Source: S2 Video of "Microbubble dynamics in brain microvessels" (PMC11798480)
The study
The authors perfuse juvenile Wistar rats (postnatal day 5-15), shortly after death, with SonoVue microbubbles and a dye (Evans Blue or blue India ink), cut live acute cortical slices 250 µm thick, and film the bubbles inside small vessels with high-speed cameras while applying ultrasound pulses like those used to open the blood-brain barrier.

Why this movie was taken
It is one of the microsecond-timescale recordings of bubbles confined in a brain microvessel. According to the caption, two microbubbles are exposed to one ultrasound pulse (centre frequency 1 MHz, peak-negative pressure 0.8 MPa, 15 cycles, about 15 µs). It is a single-panel greyscale transmitted-light view through a 60x water-dipping lens, lit by 10-ns laser pulses, with no fluorescent marker. Frames are 0.1 µs apart (10 million frames per second); the printed clock runs from 0.1 to 25.6 µs. The length of the white scale bar and the direction of ultrasound travel are not stated for this movie.

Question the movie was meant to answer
How do the size, shape and position of microbubbles in a brain microvessel behave before, during and after an ultrasound pulse?

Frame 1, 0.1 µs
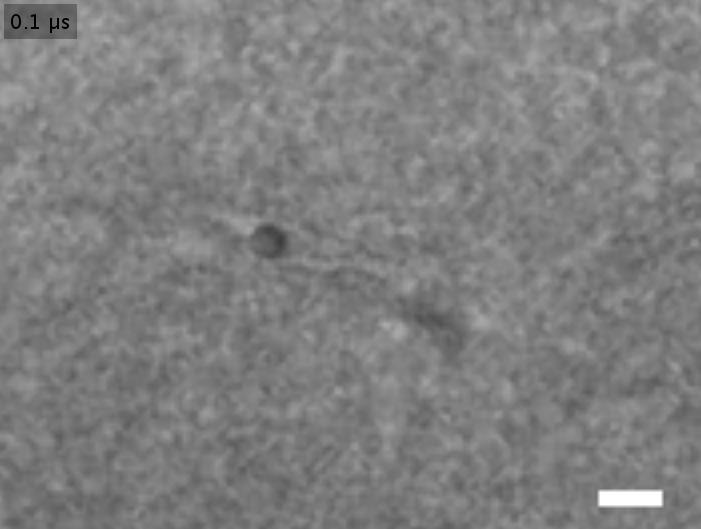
A resting microbubble sits in a cortical microvessel, apparently before the ultrasound has begun to drive it. The bubble is a single dark, nearly circular body, because its gas core deflects transmitted light. Faint paired lines leading away from it are probably the vessel walls, and the bubble seems to span much of the lumen between them. Its round outline suggests that surface tension and the shell set its shape, with little squeezing by the wall.

SonoVue bubbles are sulphur hexafluoride gas inside a flexible phospholipid shell. In brain capillaries generally, a thin endothelium sealed by tight junctions forms the blood-brain barrier, supported by basement membrane, pericytes and astrocyte endfeet; none of these can be resolved here. The slice is living tissue, but its vessels carry perfusate without heart-driven flow, so rapid motion should come from the sound.

At 1 MHz, each low-pressure phase should let the gas expand and each high-pressure phase compress it, about once per microsecond. The experiment asks how far the bubbles swell, deform and move, and so how they might load the wall.

Only one bubble is unmistakable. The blurred dark patch further along the vessel could be the second, out of focus, or dye or a cell; its response to the pulse may tell.

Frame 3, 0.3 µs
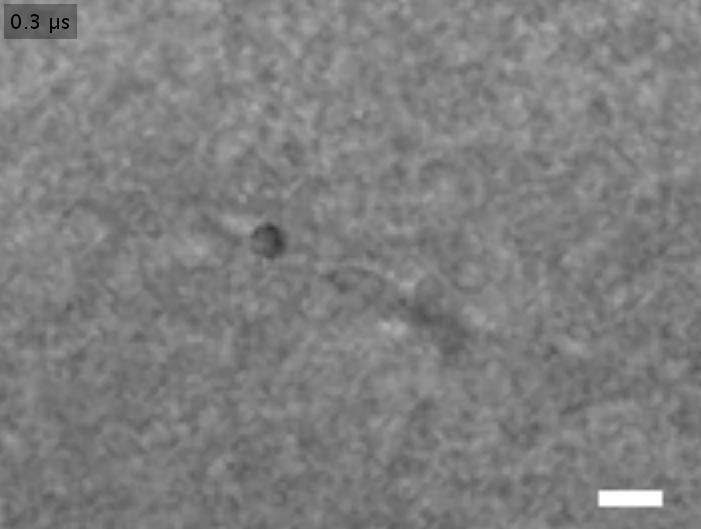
The microbubble is still essentially at rest, round and in the same place in the vessel. Its edge looks marginally tighter now, but the difference is no larger than the frame-to-frame flicker, so I would not call it compression. These 0.2 µs cover about a fifth of a 1 MHz cycle, long enough for a strongly driven bubble to change radius visibly. The sound has therefore probably not reached the bubble, or is still too weak to move the gas and its shell measurably.

The blurred dark patch further along the vessel also stays put, so it is a real structure rather than passing grain, though its stillness cannot separate an out-of-focus bubble from dye or a cell. The wall lines near the bubble fade, but the background grain changes with each laser pulse, so this is not evidence that the endothelium moved. The interval serves as a baseline for bubble size and position.

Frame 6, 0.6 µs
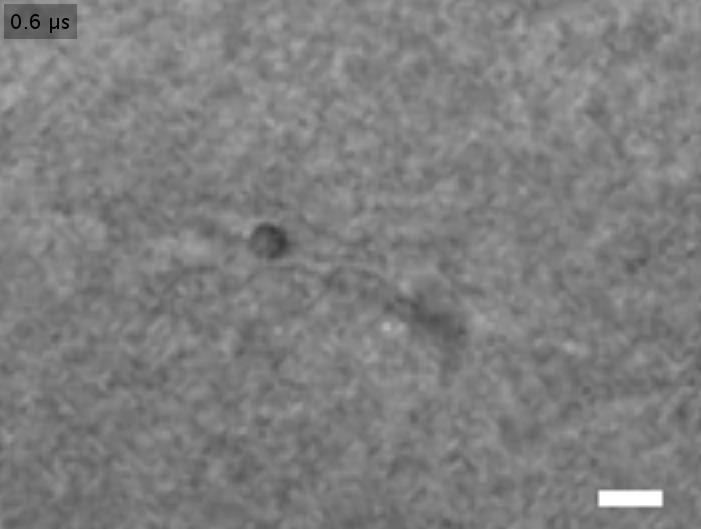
The microbubble has probably begun its first, weak expansion. Its dark disc widens slightly but steadily over these 0.3 µs, by roughly a tenth in diameter, while its centre stays in place. The change is only slightly above the flicker, but its consistent direction makes it more convincing than the marginal tightening seen earlier. The likely cause is the leading edge of the pulse: as local pressure falls, the gas expands and stretches the phospholipid shell, pushing perfusate outward. An expansion lasting a few tenths of a microsecond fits the low-pressure half of a 1 MHz cycle; shrinkage in the next half-cycle would confirm it.

The bubble stays nearly round, so the vessel wall is not yet visibly constraining it. The endothelium shows no consistent displacement, although the faint wall lines would hide a small one. The blurred patch further along the vessel also darkens by about a quarter at 0.6 µs, more than its earlier flicker. That is the first hint that it too holds gas responding to the sound, but a single step does not settle its identity.

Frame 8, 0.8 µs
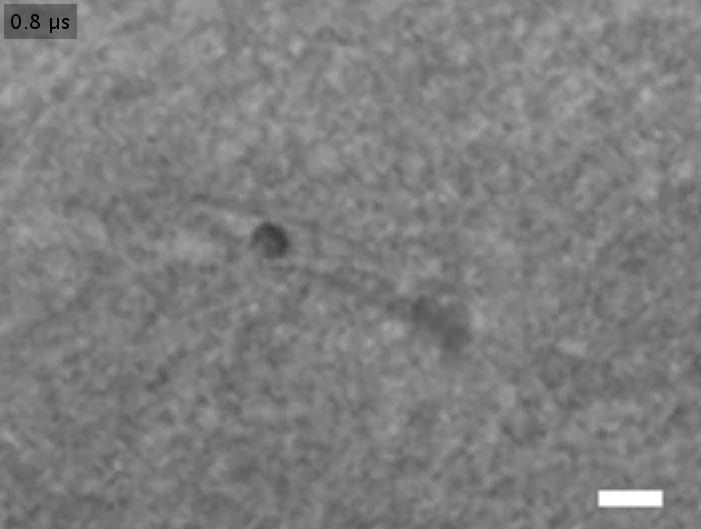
The microbubble has reached the top of its weak first swing and is beginning to turn back. Its dark disc is largest at 0.7 µs, roughly a tenth wider than at rest, and slightly smaller again by 0.8 µs, while its centre shifts too little to count as movement. The change is small for any one moment but now holds over three, which supports a gas core expanding as local pressure falls and slowing as the pressure turns. Well-driven SonoVue bubbles in other recordings often change radius severalfold within a cycle, so the forcing here is still slight. The lower edge facing away from the blurred patch looks paler, but one weak edge is not evidence that the shell is deforming.

The probable vessel walls show as two faint lines flanking the bubble and running toward the blurred patch. This supports the patch lying in or against the same vessel. Some perfusate probably separates bubble from endothelium, and neither wall visibly bulges. The patch stays darker than at rest through 0.6-0.8 µs, in step with the bubble, so a second, out-of-focus bubble becomes more likely.

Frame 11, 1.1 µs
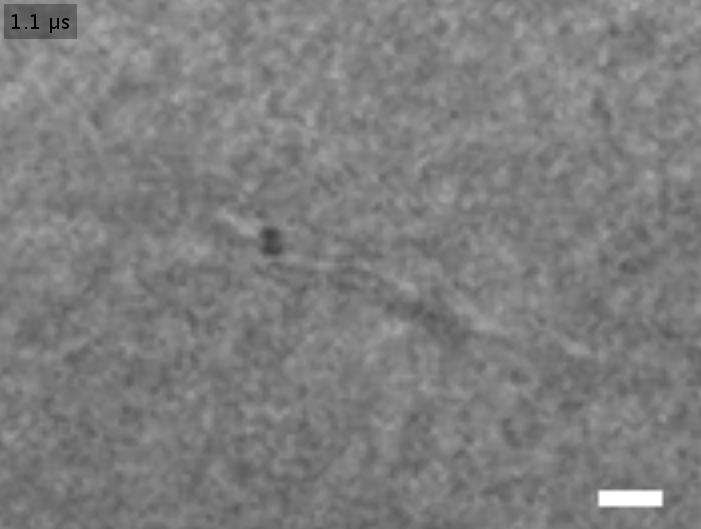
The sound is now clearly compressing the microbubble, as expected in a high-pressure phase. Its gas core loses roughly a third of its diameter, mostly by 1.0 µs, then nearly stops shrinking while its centre stays in place. This supports the weak expansion proposed earlier: a swell followed by a squeeze within about half a microsecond fits 1 MHz driving.

The compression is uneven. The bubble shortens more along the vessel than across it, ending slightly taller than wide, with a faint waist. Probably the walls restrict sideways inflow, so perfusate rushes in mainly along the lumen and flattens the gas from its ends. A buckling lipid shell could also do this, and the waist is too near the optical limit to call splitting or jetting.

The patch further along the vessel also narrows and fades in step, which favours an out-of-focus second bubble, though repetition is needed. Adjacent wall lines look sharper and may be drawn inward, but the grain prevents a firm claim.

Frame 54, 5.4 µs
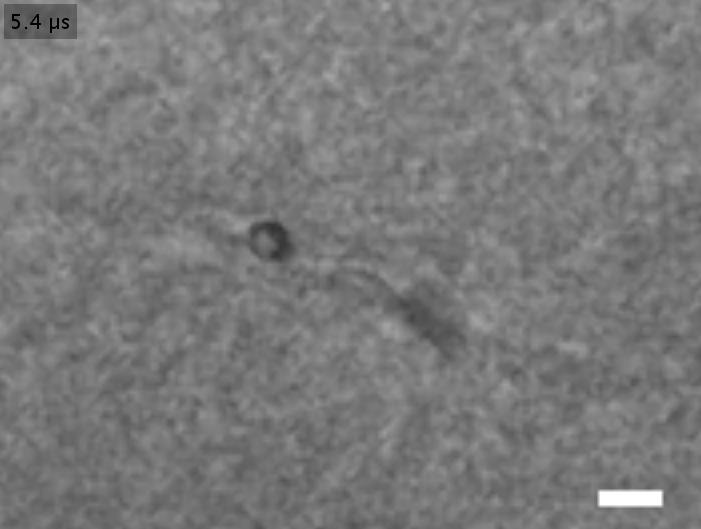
Both microbubbles are now pulsing strongly with the sound, where the earlier swings were weak. The first large expansion comes at 1.7-1.8 µs and full swing by 2.7-2.8 µs. About four acoustic cycles on, the sharp bubble repeats every microsecond. It swells over several tenths of a microsecond, peaks near 4.7-4.8 µs, collapses mostly between 4.9 and 5.0 µs, rebounds briefly at 5.1 µs, shrinks again at 5.2 µs and is regrowing by 5.4 µs. Slow growth with abrupt collapse suggests that inward-rushing perfusate, not just gas elasticity, drives the collapse; a compressed gas core springing back could give the brief rebound. The gas core survives as one body. Its collapsed remnant now lies about a sixth of a resting diameter nearer the second bubble than at 1.1 µs, so it may have begun to drift, though mid-growth positions hardly differ.

At its peak the bubble is oval, about three times its collapsed length along the vessel but little more than twice its width. Probably the endothelium and surrounding tissue resist sideways growth while perfusate yields along the lumen. Comparing matching moments over several cycles, the lines just below the bubble shift outward by under a tenth of its resting diameter at full swing, while those between the bubbles stay put. The wall there is probably being pushed locally, although light bent by the gas could mimic this.

The patch darkens, broadens, gains a pale centre and then fades in step, so it is very likely the second, out-of-focus bubble, settling my earlier doubt.

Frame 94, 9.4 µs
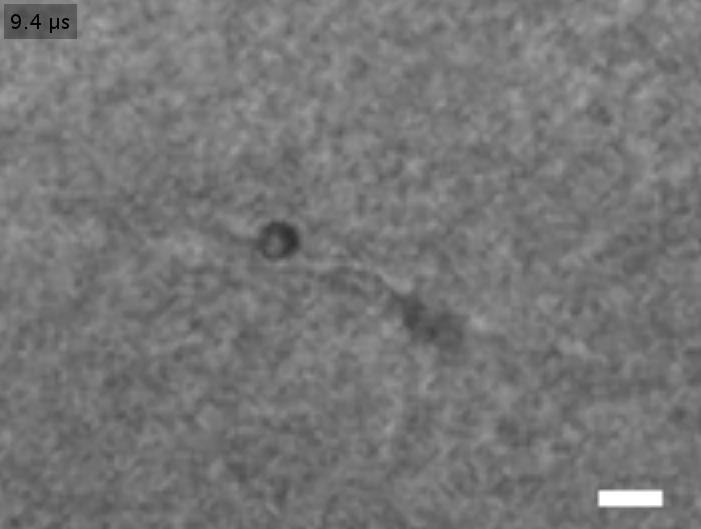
The pulsing microbubble is travelling along its vessel. At matching moments of the acoustic cycle it sits about a fifth of a resting diameter nearer the second bubble than four cycles earlier, a gain of roughly a twentieth per cycle. Within each cycle its centre also sways by about a fifth of a diameter, toward the neighbour as it swells and back as it regrows after collapse; the net drift is what remains when the phases are matched. With no heartbeat driving flow, the ultrasound probably pushes it. One candidate is secondary Bjerknes force, the attraction between bubbles pulsing nearly in phase; another is direct radiation force, or uneven flow of perfusate past a confined bubble. The blurred second bubble shows no clear answering approach, so attraction is unproven.

The pulsation itself is steady. The gas core still peaks near 8.7-8.8 µs, collapses by 9.0 µs, and recovers almost the size it had at 5.4 µs. No fragment is visible, but the size of a driven bubble depends on the pressure at that moment, so it cannot show how much gas remains. The second bubble reaches its faintest about 0.1 µs later, perhaps because its size or confinement differs. The endothelium shows no lasting displacement.

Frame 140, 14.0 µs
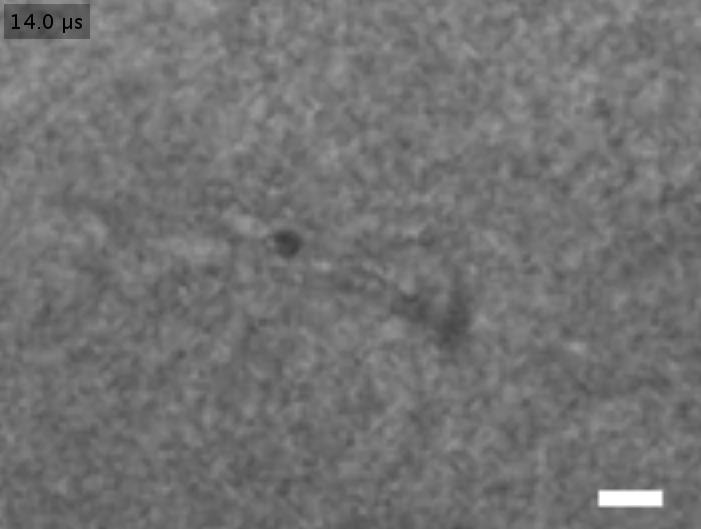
Both microbubbles are still locked to the 1 MHz sound, and neither shows clear change in swing or breakup after nearly five more cycles. At 13.4 µs the sharp bubble is about the size it was at 9.4 µs and has moved on by about 0.15 of a resting diameter, so its drift toward the second bubble continues, a little more slowly. If mutual attraction is pulling it, drag from perfusate or the nearby wall may partly oppose that pull.

Confinement is clearer within a cycle. The gas core is only mildly oval until 13.5 µs; its width then levels off by 13.6 µs while its length keeps increasing to 13.7 µs. At that peak its lower edge reaches the resting position of the wall line beneath it. Over matching peaks of these cycles, nearby lines again shift outward by under a tenth of the resting diameter and return, so the endothelium and surrounding tissue probably give slightly while resisting sideways growth. Collapse to a small rounded body by 14.0 µs remains abrupt. In several late collapses (11.2, 12.2 and 13.2 µs) the darkest remnant lies slightly off the bubble's centre line, away from that wall line, which suggests an uneven collapse, though it is near the optical limit.

The second bubble still lags: it keeps its pale centre at 13.9 µs while the first shrinks, and appears faintest about 0.1 µs after the first collapses.

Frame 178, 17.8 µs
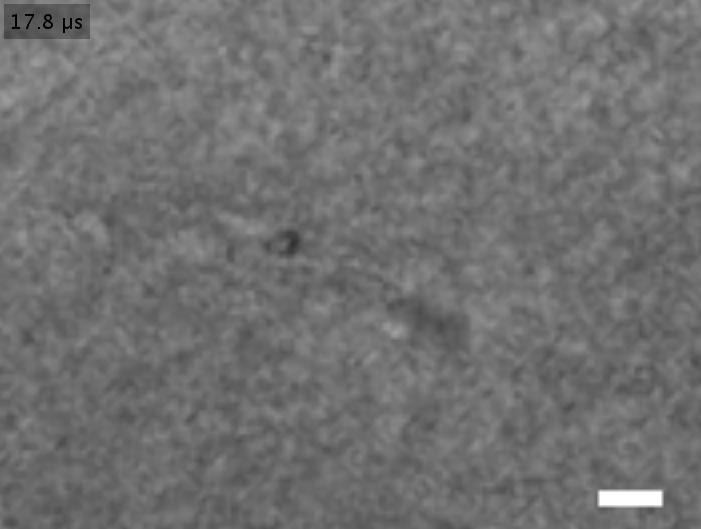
The ultrasound drive has faded, and both microbubbles are settling. The sharp bubble still makes a full oval swing near 14.7 µs, a nearly full one near 15.7 µs and a much smaller, almost round one at 16.6 µs, as expected when a 15-cycle pulse that began near 0.6 µs runs out at about 16 µs. It contracts briefly at 16.9-17.0 µs, becoming small and faint, recovers by 17.1-17.2 µs and then holds nearly steady until 17.8 µs. That late contraction could be residual sound, or free ringing as perfusate inertia and gas elasticity exchange their remaining energy against viscous and shell damping.

The gas core survives as one rounded body, its pale centre probably light passing through it, but it settles at only about three-quarters of its diameter before the pulse. If it stayed spherical and in focus, it has lost more than half its volume; driving may have expelled gas or shed shell lipid. In free lipid-coated bubbles at 1 MHz, examples ended 10% and 30% narrower after 10-15 cycles [PMC5501608].

The drift ends with the drive, leaving the bubble at about the position it last collapsed to, nearly half an original diameter closer to its neighbour. The second bubble persists as a blurred body elongated along the vessel, no longer clearly pulsing. The walls between them show no lasting bulge, though subtler endothelial damage would be invisible here.

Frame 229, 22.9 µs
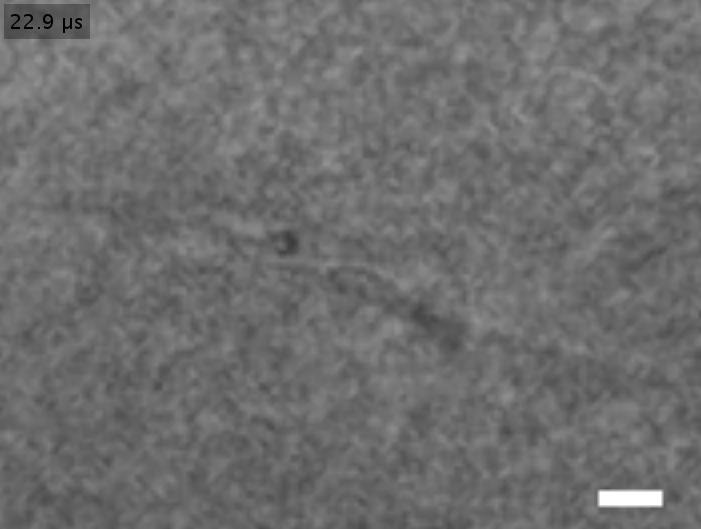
Both microbubbles have stopped pulsing, which supports the earlier reading that the ultrasound drive has ended. From 21.9 to 22.9 µs, about one former acoustic cycle, the sharp bubble shows no swell or collapse beyond the flicker. Its gas core remains a single small, rounded body with a pale centre, so the ringing has died away, probably through viscous drag in the perfusate and friction in the lipid shell.

The bubble stays nearly where the drive left it. Averaged over many moments, it creeps back since 17.8 µs by only about a twentieth of its resting diameter, roughly a tenth of what it gained, while the wall lines stay fixed. Slightly strained wall and tissue may be relaxing, or perfusate settling; a slow change in the bubble's outline could also look like this. Most of the displacement outlasts the pulse by several microseconds. Its reduced diameter is also stable, which suggests that gas was lost during the drive; SF6 dissolves slowly in water, so little should leave in this interval.

The second bubble, still blurred, keeps its elongated shape without sound. Perhaps the lumen squeezes it, or dye or a cell overlaps it. The curved wall between the bubbles reads more clearly but without a lasting bulge; leakage could not be judged here.

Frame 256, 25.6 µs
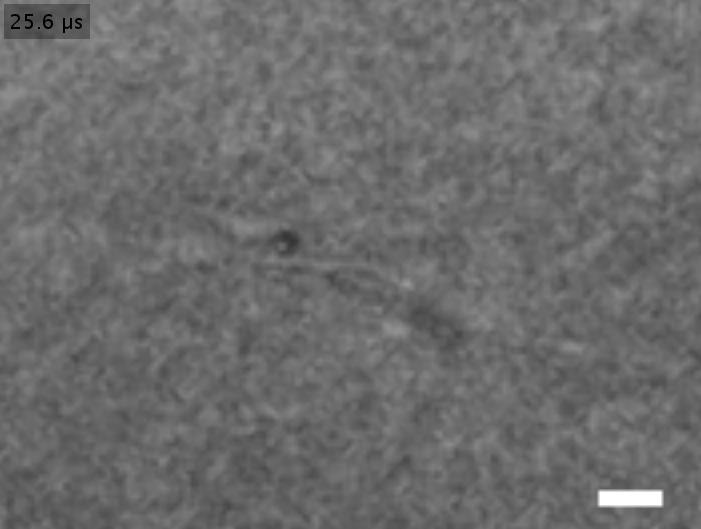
Both microbubbles remain at rest, now roughly 10 µs after the drive should have ended. The sharp bubble shows no swell or collapse through the last microsecond, only flicker in its dark rim and pale centre, so no late ringing or returning echo is driving it measurably. Its gas core is still one rounded body and has not measurably moved since 22.9 µs. Surface tension and the remaining lipid shell probably hold it round, while perfusate drag damps any motion.

The second bubble also keeps its blurred, elongated outline, and the curved wall between the two shows no lasting bulge. Most of the displacement made during the pulse therefore persists, and so does the sharp bubble's reduced size, about three-quarters of its diameter before the sound. Both bubbles outlive violent pulsation without visible fragments. This covers only the immediate aftermath: gas dissolution, slow tissue relaxation and barrier leakage generally take milliseconds to minutes, so intact-looking walls here do not show that the endothelial junctions stayed sealed.

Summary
Two gas bubbles turn sound pressure into cyclic motion inside a cortical microvessel, and perfusate, endothelium and surrounding tissue shape that motion. The sharp bubble is nearly still until about 0.5 µs, swells weakly to 0.7 µs and is clearly compressed by 1.1 µs. It then makes 16 expansions, one per microsecond, from about 1.7 to 16.6 µs. They reach full size by 2.7 µs and hold it until about 14.7 µs; the last is weak. At full swing the bubble lengthens along the vessel more than it widens, then collapses abruptly, often with a brief rebound and second minimum. Lines just beside it shift outward slightly in step, probably because the wall is pushed locally. The blurred second bubble pulses nearly in step, about 0.1 µs later.

The drive fades by about 17 µs, and both bubbles rest until 25.6 µs. The sharp bubble ends nearly half its original diameter closer to its neighbour, after creeping back by only about a tenth of that gain. It also ends smaller, at about three-quarters of its starting diameter.

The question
The movie answers this partly: clearly for the sharp bubble, weakly for the second. Before the pulse (0.1-0.3 µs) the sharp bubble is round and stationary. During it, the bubble pulses at about 1 MHz and becomes oval along the vessel at peak (4.7-4.8 and 13.7 µs), with abrupt collapses (4.9-5.0 and 14.0 µs), a sway of about a fifth of a diameter in each cycle, and net drift from about the third microsecond to the end of the drive. Afterwards (17.8-25.6 µs) it is rounded, smaller, displaced and almost still. The second bubble visibly pulses, but blur prevents measuring its size or shape. Wall lines between the bubbles stay fixed, and none is left displaced; barrier opening is untested.

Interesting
1. The sharp bubble's resting diameter falls by about a quarter (0.1 against 25.6 µs), implying loss of over half its volume if it stayed spherical. The smaller size is already present by 17.2 µs, so the change happens during the drive. Driving may expel gas or shed shell lipid; a focus change could mimic this. A bubble in another recording of this study under the same pulse also ends about a fifth narrower, and shrinkage of 10% and 30% is reported in examples of free lipid-coated bubbles [PMC5501608]. I am moderately sure. Test: film through focus before and after, with labelled lipid and varied cycle number.

2. The bubble's peak width barely changes from about 3 to 15 µs, and its lower edge stops near the resting position of the wall line beneath it. Lines just beyond that edge move outward by under a tenth of the resting diameter at full swing and return. In another recording of this study the wall visibly distends with the bubble, several times further. Wall and tissue here probably give a little and limit sideways growth. Confidence is moderate to low, because light bent by the gas could shift those lines. Test: track both edges and labelled endothelium in wide and narrow vessels.

3. The bubble drifts toward its neighbour and mostly stays there. Mutual attraction, radiation force or uneven perfusate flow could move it; wall contact or drag could hold it. The second bubble shows no measurable approach in return, although confinement or blur could hide one. In another recording of this study two closer bubbles merge during the pulse, so neighbours can meet, but that does not identify the force here. The displacement is fairly certain, its cause is not. Test: compare single bubbles and pairs while reversing the ultrasound direction.

